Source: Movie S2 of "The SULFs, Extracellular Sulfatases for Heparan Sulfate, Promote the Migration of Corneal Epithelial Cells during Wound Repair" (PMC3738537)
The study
SULF1 and SULF2 are extracellular enzymes that remove 6-O-sulfate groups from heparan sulfate chains, which bind many growth factors and morphogens. The authors test what these enzymes do in corneal epithelial repair, using wounded mouse corneas and scratched cell cultures.

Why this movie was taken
It is one of three matching movies of primary mouse corneal epithelial cells (wild-type, Sulf1−/− and Sulf2−/−). This one shows Sulf1−/− cells, grown to a confluent monolayer on a matrix-coated plate and scratched with a 10 µL pipette tip. It is a single panel of transmitted light (10× objective, 37°C, 5% CO2), with no fluorescent marker. The methods give one image every 15 min and a legend gives 24 h of monitoring, but these do not fit the file's 265 frames, so the real frame interval is uncertain. No clock or scale bar is printed.

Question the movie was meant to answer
How do corneal epithelial cells lacking SULF1 behave after the monolayer is scratched, and how does the wound edge move, if at all, over time?

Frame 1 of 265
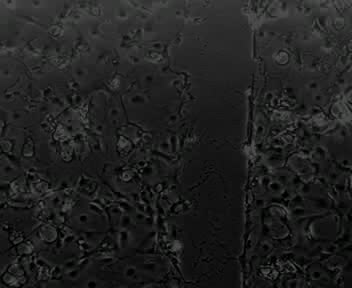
These are primary corneal epithelial cells from a Sulf1−/− mouse, grown as a sheet on matrix and just cut by a pipette tip. In corneal epithelium generally, cells at a fresh margin respond to lost neighbours and to factors released by damage, such as EGF-receptor ligands. They extend lamellipodia, grip the matrix through integrins and pull the sheet behind them, so the wound closes mainly by migration. Heparan sulfate at the cell surface and in the matrix tunes this by holding and presenting growth factors and morphogens. SULF1 normally trims its 6-O-sulfates; without it, the chains probably keep more of them, although SULF2 may partly compensate. The experiment asks whether these cells can still advance.

For now the wound is open and neither sheet has visibly spread into it. One margin is straight, with a thick, high-contrast rim that is probably sheet folded or piled up by the tip; the opposite margin is ragged, as if cells tore away in clumps. The lane between them is almost bare, with only faint traces that could be scored matrix or cell remnants. Behind both margins the cells are broad and flat, with dark nuclei, and the rounded, refractile cells among them are probably loosely attached or dying.

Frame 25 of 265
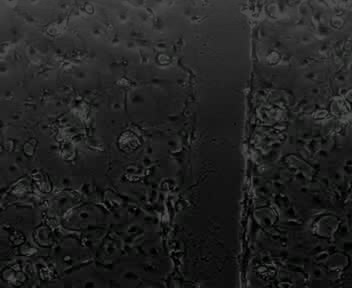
Both Sulf1−/− sheets have begun creeping into the wound, so loss of SULF1 does not block the start of migration. The advance is small and gradual, and the lane stays wide open. The ragged margin has gained the most, filling some hollows with thin, low-contrast edges that are probably spreading lamellipodia. The thick rim opposite has shifted only slightly.

The rows behind the margins are moving too. Refractile cells riding on or within both sheets are carried toward the wound, while many cells deeper in barely shift, and faint traces in the lane hold their place, ruling out stage drift. That gradient suggests front cells pull on neighbours through cell-cell junctions, although followers may also crawl actively. Behind the thick rim, cells move farther than the rim itself and crowd against it, so the folded edge may be poorly gripping the matrix.

One bright, rounded cell at the ragged margin disappears early, probably detaching as damaged debris.

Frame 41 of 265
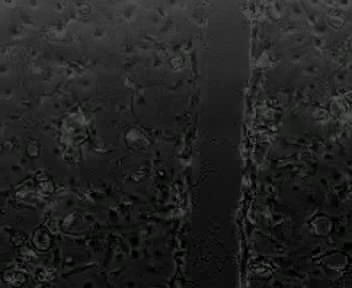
The Sulf1−/− sheet at the ragged margin keeps advancing and is evening out its front. Its most recessed stretches, including the clump of refractile cells, move farthest, while stretches already ahead gain little, so the edge is now nearly straight. An actomyosin cable along the margin could pull in concave parts this way, but lagging cells simply crawling to catch up would look the same without an actin label. The movement is gradual, with no sudden snap that would suggest elastic recoil.

The followers support the earlier gradient: a rounded cell near this front is carried clearly toward the wound, one farther back travels less, and those deepest hardly move.

Across the lane, the thick rim still barely advances, bulging forward only slightly in places. Cells behind it continue toward the wound and pack against it, making a broader, crowded band. The sheet there is therefore motile, and the rim is probably acting as a local obstacle, so its lag need not reflect SULF1 loss.

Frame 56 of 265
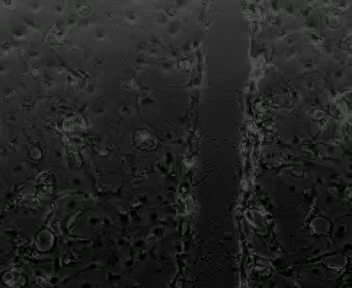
The Sulf1−/− sheet at the once-ragged margin now advances with its followers moving faster than its edge. With its hollows largely filled, the front still gains ground where it had been most recessed but only a little elsewhere, without a burst. A thin, low-contrast fringe leads it, probably lamellipodia, and has reached faint marks in the scratched lane that stay fixed, so cells are crawling over the substrate.

The rounded cell riding just behind this front travels roughly twice as far as the edge ahead of it and closes on it, and a large rounded cell several rows back also outpaces the edge; only the deepest rows barely move. Followers are thus compressing toward the front, which suggests that they crawl actively rather than being simply towed. Two small refractile bodies behind the front fade in place; they may be flattening, leaving focus or breaking down.

The thick rim opposite is nearly stationary, yet refractile cells behind it still shift toward it and pack more tightly. Closure is therefore mostly one-sided, which supports a local obstacle at the rim over a general motility defect, since both sheets lack SULF1.

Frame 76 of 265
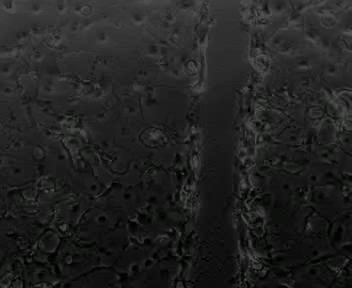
Both Sulf1−/− sheets now contribute to closure, so the thick rim is not a fixed barrier and my "mostly one-sided" reading no longer holds. Along its middle stretch the rim puts out a low-contrast fringe, probably spreading lamellipodia, and gains at least as much ground as the front opposite. Elsewhere it barely moves, which fits uneven grip on the matrix or a fold that is loosening locally.

The opposite front still creeps forward steadily, but only slightly. A large rounded cell several rows behind it, and another close to the edge, travel farther toward the wound than the margin does. Followers are therefore closing up on the front, which suggests they are partly crawling or being pushed rather than simply towed. The deepest cells of this sheet still hardly move, whereas behind the rim even the rows farthest from the wound, static at first, now travel toward it: recruitment is spreading backward through that sheet.

Cell outlines sharpen abruptly across the whole field late on without any cell shifting, so this is an image refresh and not evidence of changing junctions. The wound remains open.

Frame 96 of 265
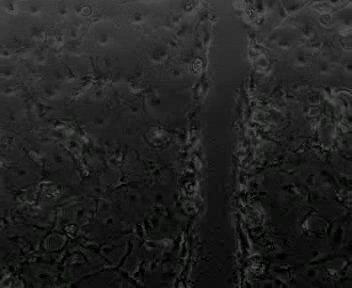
The once-ragged Sulf1−/− sheet is now moving in depth, with followers several rows back outpacing the edge they approach. Its front gains only a narrow strip, and the rounded cell just behind it slows to about that pace or less. The large rounded cell several rows back travels at least as far as the edge, and in one part of this sheet nuclei and refractile cells many rows from the wound travel farther still, whereas equally deep cells elsewhere stay put. My rule that the deepest cells move least therefore holds only regionally.

Towing by the leading row alone would not readily make followers outrun it, so these cells are probably crawling themselves, perhaps guided by tension through junctions. The result is crowding behind the front. Dark borders between some followers also change course, and a nucleus beside them shifts, which suggests neighbour rearrangement or changing overlap.

The body of the opposite rim gains almost nothing and only its faint middle fringe edges forward, so its earlier local advance has slowed. Behind it, the deepest rows now move as fast as those closer in. The wound narrows slightly but remains open; Sulf1−/− cells remain motile even where their edge is slow.

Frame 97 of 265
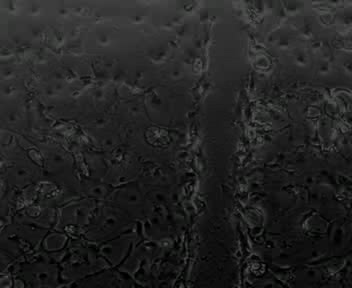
The Sulf1−/− sheets cannot have moved here: this frame repeats the microscope image of frame 96, redrawn more sharply. Both margins, the large rounded follower and the rounded cell near the once-ragged front hold exactly the same places. Nothing about migration speed follows from that stillness.

The crisper rims of rounded cells behind both fronts are therefore a clearer view of existing structure, not a response of the cells.

That view shows many followers still in a flat, continuous sheet, with rounded cells scattered among them. The large rounded follower is divided by fine lines radiating from a bright centre, so it is probably a lobed cluster of cells or a vacuolated cell rather than one simple round cell. Faint, irregular outlines lie just ahead of part of the thick rim, probably thin lamellipodia; fainter traces of them were already there, so they are not a new protrusion. Whether they advance will test that reading.

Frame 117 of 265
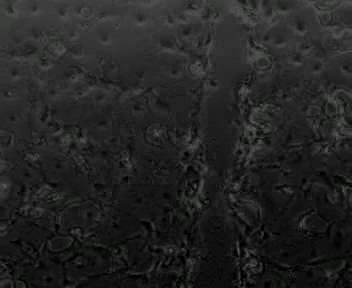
The thick-rimmed Sulf1−/− sheet has resumed its local advance and now outpaces the front opposite. The faint outlines ahead of its middle stretch persist at first, then refractile cell material behind them moves up into that space. This sequence supports my lamellipodia reading: a thin protrusion probably grips the matrix first, then traction and rear contraction bring the thicker cell body forward. The rim above and below this stretch advances less, so adhesion or leftover folding probably varies along it.

The once-ragged front gains a smaller strip at the same level, and the wound is now narrowest there, though still open. Its two tracked rounded followers hardly move, but they are not typical: other cells several rows back still travel as far as the edge or farther. The deepest rows of this sheet, almost static until now, have also begun to move toward the wound. Recruitment has thus spread back through both sheets, like the wave of motility that travels backward from the edge in other epithelial monolayers (PMC7235313). Spreading tension or spreading front-rear polarity could both carry it.

Two refractile, rounded profiles appear deep in this sheet; they could be cells rounding for division, dying cells or settling floaters.

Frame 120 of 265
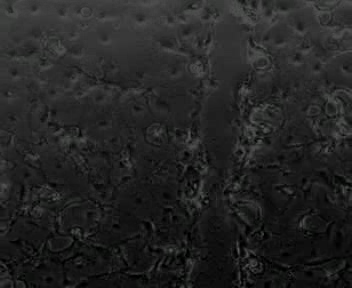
The Sulf1−/− sheets show no change here because these frames repeat one microscope image; the wound stays open, and the stillness of the fronts, followers and refractile profiles says nothing about their behaviour. Whether those profiles are rounding for division, dying or floating is therefore untested over this interval.

At the narrowest part of the wound, the cell at the tip of the thick rim's advancing stretch gains a clearer curved outline on its wound-facing side. With no new image behind it, this is the same outline drawn more sharply, and not a lamellipodium spreading or folding back. It does show that this stretch already leads closure with a thin margin ahead of its cell body. The two fronts have not touched, so nothing here yet tests how these cells join when they meet.

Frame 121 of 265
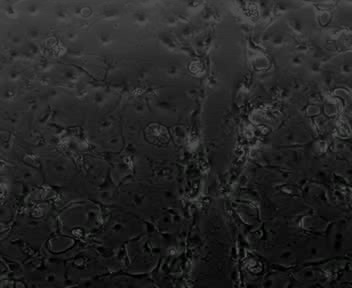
The Sulf1−/− sheets creep very slightly toward each other in this step, which does bring a new microscope image, and the wound remains open. Cells behind both margins, deep rows included, shift seamward by a barely measurable amount, so both sheets are still active in depth. The two rounded followers in the once-ragged sheet hold their places. Outlines also sharpen everywhere at once, as at frame 97, so newly crisp borders cannot be read as new junctions or rearrangement.

The clearer view does refine the state of closure. At the narrowest point, granular material and faint outlines from the thick rim's leading stretch lie closer to the opposite front than I could resolve before. These are probably thin protrusions built up over preceding frames, although cell remnants on the matrix could look similar. A very faint trace may span the remaining gap, but it does not establish contact.

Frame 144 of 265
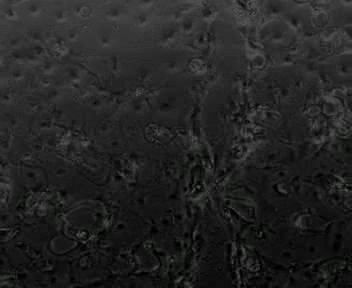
The two Sulf1−/− sheets now appear to meet for the first time, at the narrowest point of the wound, so cells lacking SULF1 can bring opposing fronts together. The thick-rimmed sheet's leading tip creeps forward while the opposite front spreads a curved, thin edge toward it. The gap shrinks gradually, and by the end fine strands and granular material cross it. These are probably lamellipodia touching or overlapping, but without a junction marker I cannot tell whether adherens junctions have formed.

Behind the tip, lines in the thick-rimmed sheet now converge on the meeting point. They could be membrane folds or wrinkles under traction, though the lines partly existed before contact.

On either side of this bridge the wound narrows only slightly and stays open, so closure is starting locally. The thick-rimmed sheet moves almost as a block, its deepest rows as far as those near the edge. In the once-ragged sheet, cells beside the upper wound, including both rounded followers, have nearly stopped before anything has reached them, while cells lower down and in the deepest rows keep moving. That slowing cannot be contact inhibition by the opposite sheet.

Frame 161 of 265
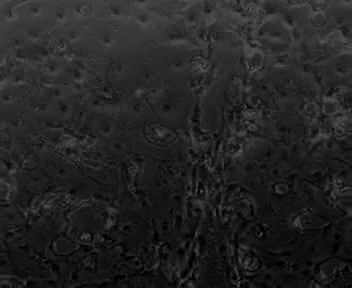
The Sulf1−/− sheets are extending their first contact into a longer bridge, so the meeting was not a transient touch. Cell material now spans the gap well above and below the original point, gradually at first and more obviously late in the interval, splitting the wound into two pockets. This looks like zippering: where the pocket ends, the margins are already close, and lamellipodia need to cross only a short distance. Both fronts also narrow the upper pocket slightly.

Within the bridge, the strands that crossed the gap and the lines converging on it give way to streaks running along the wound. Cells are probably overlapping and realigning, with some local tension redistributed, but image softening hides fine detail, and new junctions cannot be confirmed.

In the once-ragged sheet, refractile clumps many rows back shift toward the wound while the two tracked rounded followers barely move. Contact has therefore not stopped all follower movement.

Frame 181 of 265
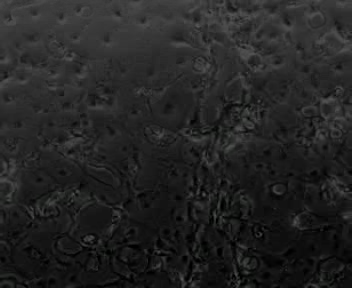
The Sulf1−/− sheets continue closing from the bridge, and the upper pocket shrinks in both width and length. From the thick-rimmed side, a broad cell with a thin curved outline spreads into it, suggesting a leading cell flattening over matrix. At the pocket's lower end, cell material builds up, consistent with further zippering. Late in the interval, granular material also extends across its upper end. This may be a second meeting of the sheets, but it must persist before I count it as contact. The lower pocket fills in another way: dark, nucleus-like spots appear within the former lane, so thin cells have probably spread across it from the margins and brought their nuclei in behind.

In the once-ragged sheet, large outlined cells and a refractile body many rows back shift slightly toward the wound, while the two tracked rounded followers stay nearly still. Movement therefore remains regional after contact, whether by crawling or by tension through the sheet.

Many outlines sharpen together partway through, probably another image refresh, so the long borders and fold-like contours now visible among followers need not be new. Streaks still mark the bridge, so its cells have not settled into an even sheet.

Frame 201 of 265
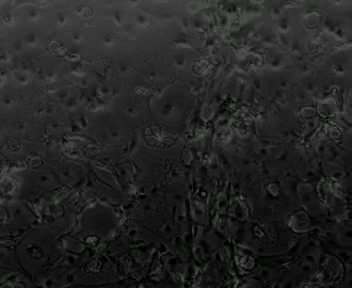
The Sulf1−/− sheets are now closing the last open ground and starting to consolidate the seam. The upper pocket has nearly gone: its upper part is sealed by slanting strands of cell material, and its smooth lower end is pinched off into a small, rounded outline. That outline is continuous with the former lane and shrinks steadily, so it is most likely the last opening over matrix rather than a cell settling there. The possible second meeting at the upper end has persisted, and I now count it as probable contact, though overlap and true junctions cannot be told apart here. In the lower pocket, cell-like outlines and nucleus-like spots lie among long streaks, so little matrix can still be exposed. Cells lacking SULF1 thus seem able to close most of this scratch, although speed needs the wild-type comparison.

Cells well away from the seam still shift toward it. On one side a bright rounded cell creeps in while a larger outlined cell behind it shortens from a tapered to a compact shape, probably by retracting its rear. Deep rows on both sides move more than the rows beside the seam, so the sheets are now compressing toward it. Contact has not arrested migration, although crawling and being pulled would look alike. Much of the new sharpness among followers arrives abruptly with another image refresh.

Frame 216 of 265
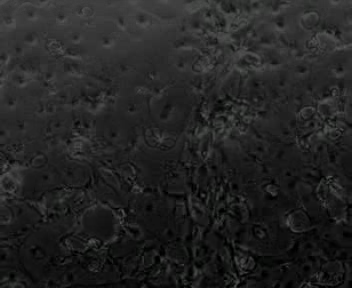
The Sulf1−/− cells are now closing the last visible opening and remodelling the seam. The rounded outline left in the upper pocket narrows steadily until it merges into granular, streaked cell material, and the slanting strands above it fade. The margin around a last opening shrinking inward would do this, by crawling or by contraction, which cannot be separated without an actin label; a cell squeezed between neighbours remains a less likely reading. Farther along, finer streaks fill the lower seam, consistent with cells packing and overlapping along the wound line, though blocky compression there hides any remaining gap.

On both sides, some nuclei and rounded cells away from the seam still shift slightly toward it, while rows beside the seam on the once-ragged side hardly move. Inward movement therefore outlasts contact but is small, and it packs cells against a nearly static seam, as expected where crowding resists further advance. The seam remains irregular, and nothing here shows whether mature junctions have formed.

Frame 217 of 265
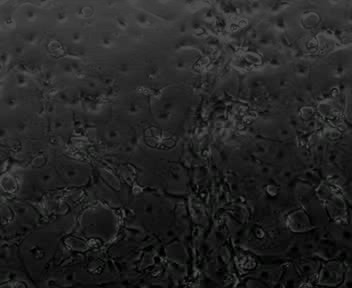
The Sulf1−/− sheets cannot have moved here, because this frame repeats the microscope image of frame 216, redrawn more sharply. Rounded cells on both sides of the seam, the lobed refractile cluster beside it and the nuclei are in identical places, and the newly crisp borders are not new junctions or protrusions.

The clearer view supports near-complete closure: granular cell material fills the upper seam, and long streaks with curved, fold-like contours line the lower seam, with no obvious broad bare lane. Cells there are probably overlapped or wrinkled where the fronts met, though slivers of exposed matrix could remain between streaks. Small, round refractile bodies in the upper seam may be dying cells or debris trapped by the meeting sheets.

The large outlined cell that I described as compacting is angular, with a thin drawn-out corner pointing away from the seam. Most of its rear taper has been drawn in, but this remnant may still be attached, so rear retraction looks incomplete.

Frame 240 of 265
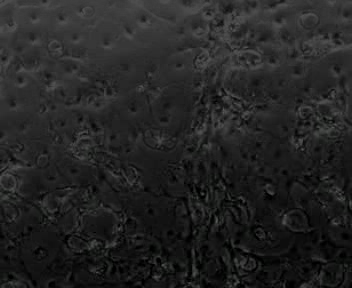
The Sulf1−/− sheets are still creeping inward long after meeting, so contact has not stopped their migration. Several nuclei in the sheet behind the former thick rim drift gradually toward the seam. On the other side, some nuclei and a rounded cell many rows back make similar small shifts. The lobed refractile cluster and the rows nearest the seam on that side stay put, so followers are packing in behind a nearly static seam.

The angular outlined cell advances and rounds on its seam-facing side while its drawn-out rear corner barely moves. It therefore looks like a polarized, crawling cell with a lagging tail that may still be attached, though pulling by neighbours could stretch it similarly. Having drawn in most of its rear earlier, it now lengthens again, so its movement may come in cycles of extension and retraction.

In the upper seam, clumped material gives way to slanting and lengthwise streaks, probably cells realigning or overlapping under compression from both sides. Softening probably explains the fading follower outlines, so I do not read it as junction loss. No broad gap reopens, and the join appears to hold.

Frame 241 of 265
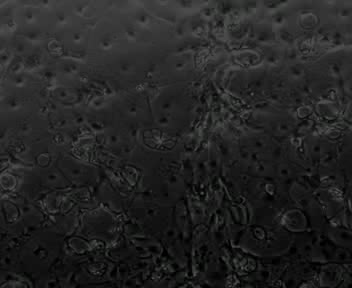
The Sulf1−/− sheets shift only very slightly in this step, which brings a new microscope image, and the closed seam holds. The former thick-rimmed side creeps seamward by a barely measurable amount, while the lobed refractile cluster and the once-ragged side hardly move. Outlines sharpen everywhere at once as the image is redrawn. Follower borders that had faded return crisp, which supports softening rather than junction loss at frame 240.

The clearer view also supports realignment in the upper seam: slanting streaks converge along a fold-like edge instead of forming a clump, probably cells overlapping or wrinkling where the sheets press together. Dark, nucleus-like spots lie between the streaks farther along, suggesting cell bodies occupy the former lane, though slivers of bare matrix cannot be excluded. The angular cell keeps its rounded seam-facing side, but its drawn-out rear now ends in a small bead close to the body. The tail may have just drawn in, or the softer image before may have blurred it outward; either way the cell is polarized, and a single step cannot separate crawling from being pulled.

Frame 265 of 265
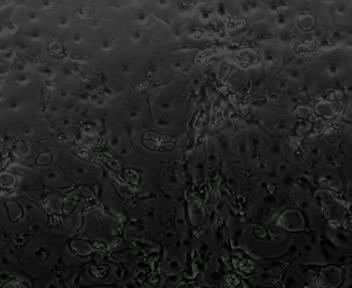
The Sulf1−/− sheets end the movie joined, with the seam still being reshaped while cells on both sides creep toward it. The angular cell and the paired rounded cells farther back edge slightly seamward, and nuclei many rows back across the join do the same. The lobed cluster and the rows nearest the seam on that side no longer advance and may even slip back very slightly, so inward crawling now packs cells rather than covering ground. The angular cell's beaded rear moves up with its front, so it is no longer held back there and the cell translocates as a whole.

In the upper seam, the fold-like edge fades gradually and becomes a shorter knot with looser streaks. Farther along, the curved folds become less distinct, leaving more nucleus-like spots between streaks. Overlapped cells are probably spreading and sharing out tension. Fine branching lines beside the knot appear only as the image sharpens at the end, so they need not be new.

Overall, cells lacking SULF1 can advance, meet and nearly close this scratch, with no clear reopening. Migration was the visible driver; I could confirm no division. Whether SULF1 loss slows closure requires the wild-type comparison, and junction maturity remains unknown.

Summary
These Sulf1−/− corneal epithelial cells close a scratch as connected sheets: thin, probably lamellipodial edges creep over the matrix, and cells many rows back join in later. Times are frame numbers. The file holds 53 distinct images, each shown for about five frames, so stillness between neighbouring frames often means a repeat. At 15 min per image it would span 13 h; filling 24 h would need about 28 min per image.

Both sheets are advancing by frame 25. The ragged one fills its hollows by about frame 41, then its front slows while followers close up on it. The thick-rimmed sheet lags, advances locally from about frame 76, and leads from about frame 100. By frame 96 the wound is roughly half its starting width along its upper part. Fronts appear to meet between frames 121 and 144. The bridge lengthens by frame 161, the lower pocket gains nuclei by frame 181, and the last visible opening in the upper pocket shrinks away by about frame 216. The seam is then remodelled, and deep rows still creep inward to frame 265. I confirmed no divisions, but the softened images could hide some.

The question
Partly answered. Sulf1−/− cells advance gradually from both margins, meet locally, extend that contact along the wound, and show no clear reopening. Frames 1, 96, 121, 144, 161 and 216 show this best. SULF1 is therefore not essential for migration or near-complete closure in this culture.

The matching movies hint at a delay. The wild-type field has no open lane by frame 145, and the Sulf2−/− field is down to a narrow one, although both began with a wider lane than this field, which closes at about frames 200–216. Followers near this ragged front peak by about frame 60 at roughly 2.4 pixels per image and fall to about 1 by frame 100, before contact; in the wild type they hold at 2–3 until the fronts meet. This is one field per genotype, with uncertain intervals and no scale bar, so it is a lead and not proof. All three fields have one straight, bright rim, and in the wild type it also lags, so that lag belongs to the scratch rather than to SULF1 loss. Heparan sulfate sulfation and SULF2 compensation are not visible.

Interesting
1. Movement spreads backward. Rows nearest the margins move first; the farthest rows behind the thick rim join by about frame 60, and those behind the ragged margin only near frame 100. Near-front cells then slow while deep rows keep going, even after closure. Backward waves of motility are known in other epithelial monolayers (PMC7235313). The farthest rows in the wild-type field already move early, so recruitment may be late without SULF1; that is a guess. Test with nuclear tracking, traction microscopy and replicate scratches in all genotypes.

2. A large rounded structure behind the once-ragged front is refractile from the start, and by frame 97 shows partitions radiating from a bright centre, which persist to the end. It is carried toward the wound, then stalls near frame 100. It could be clustered cells, a vacuolated cell or a fluid-filled blister. The wild-type field holds similar lobed bodies, so it is probably not caused by SULF1 loss. Test with membrane and nuclear dyes in confocal stacks.

3. The seam stays streaked and refractile to the end, suggesting overlapped cells or trapped debris. Slow junction maturation is a guess. Test with live E-cadherin and actin reporters and a death dye, in all three genotypes.

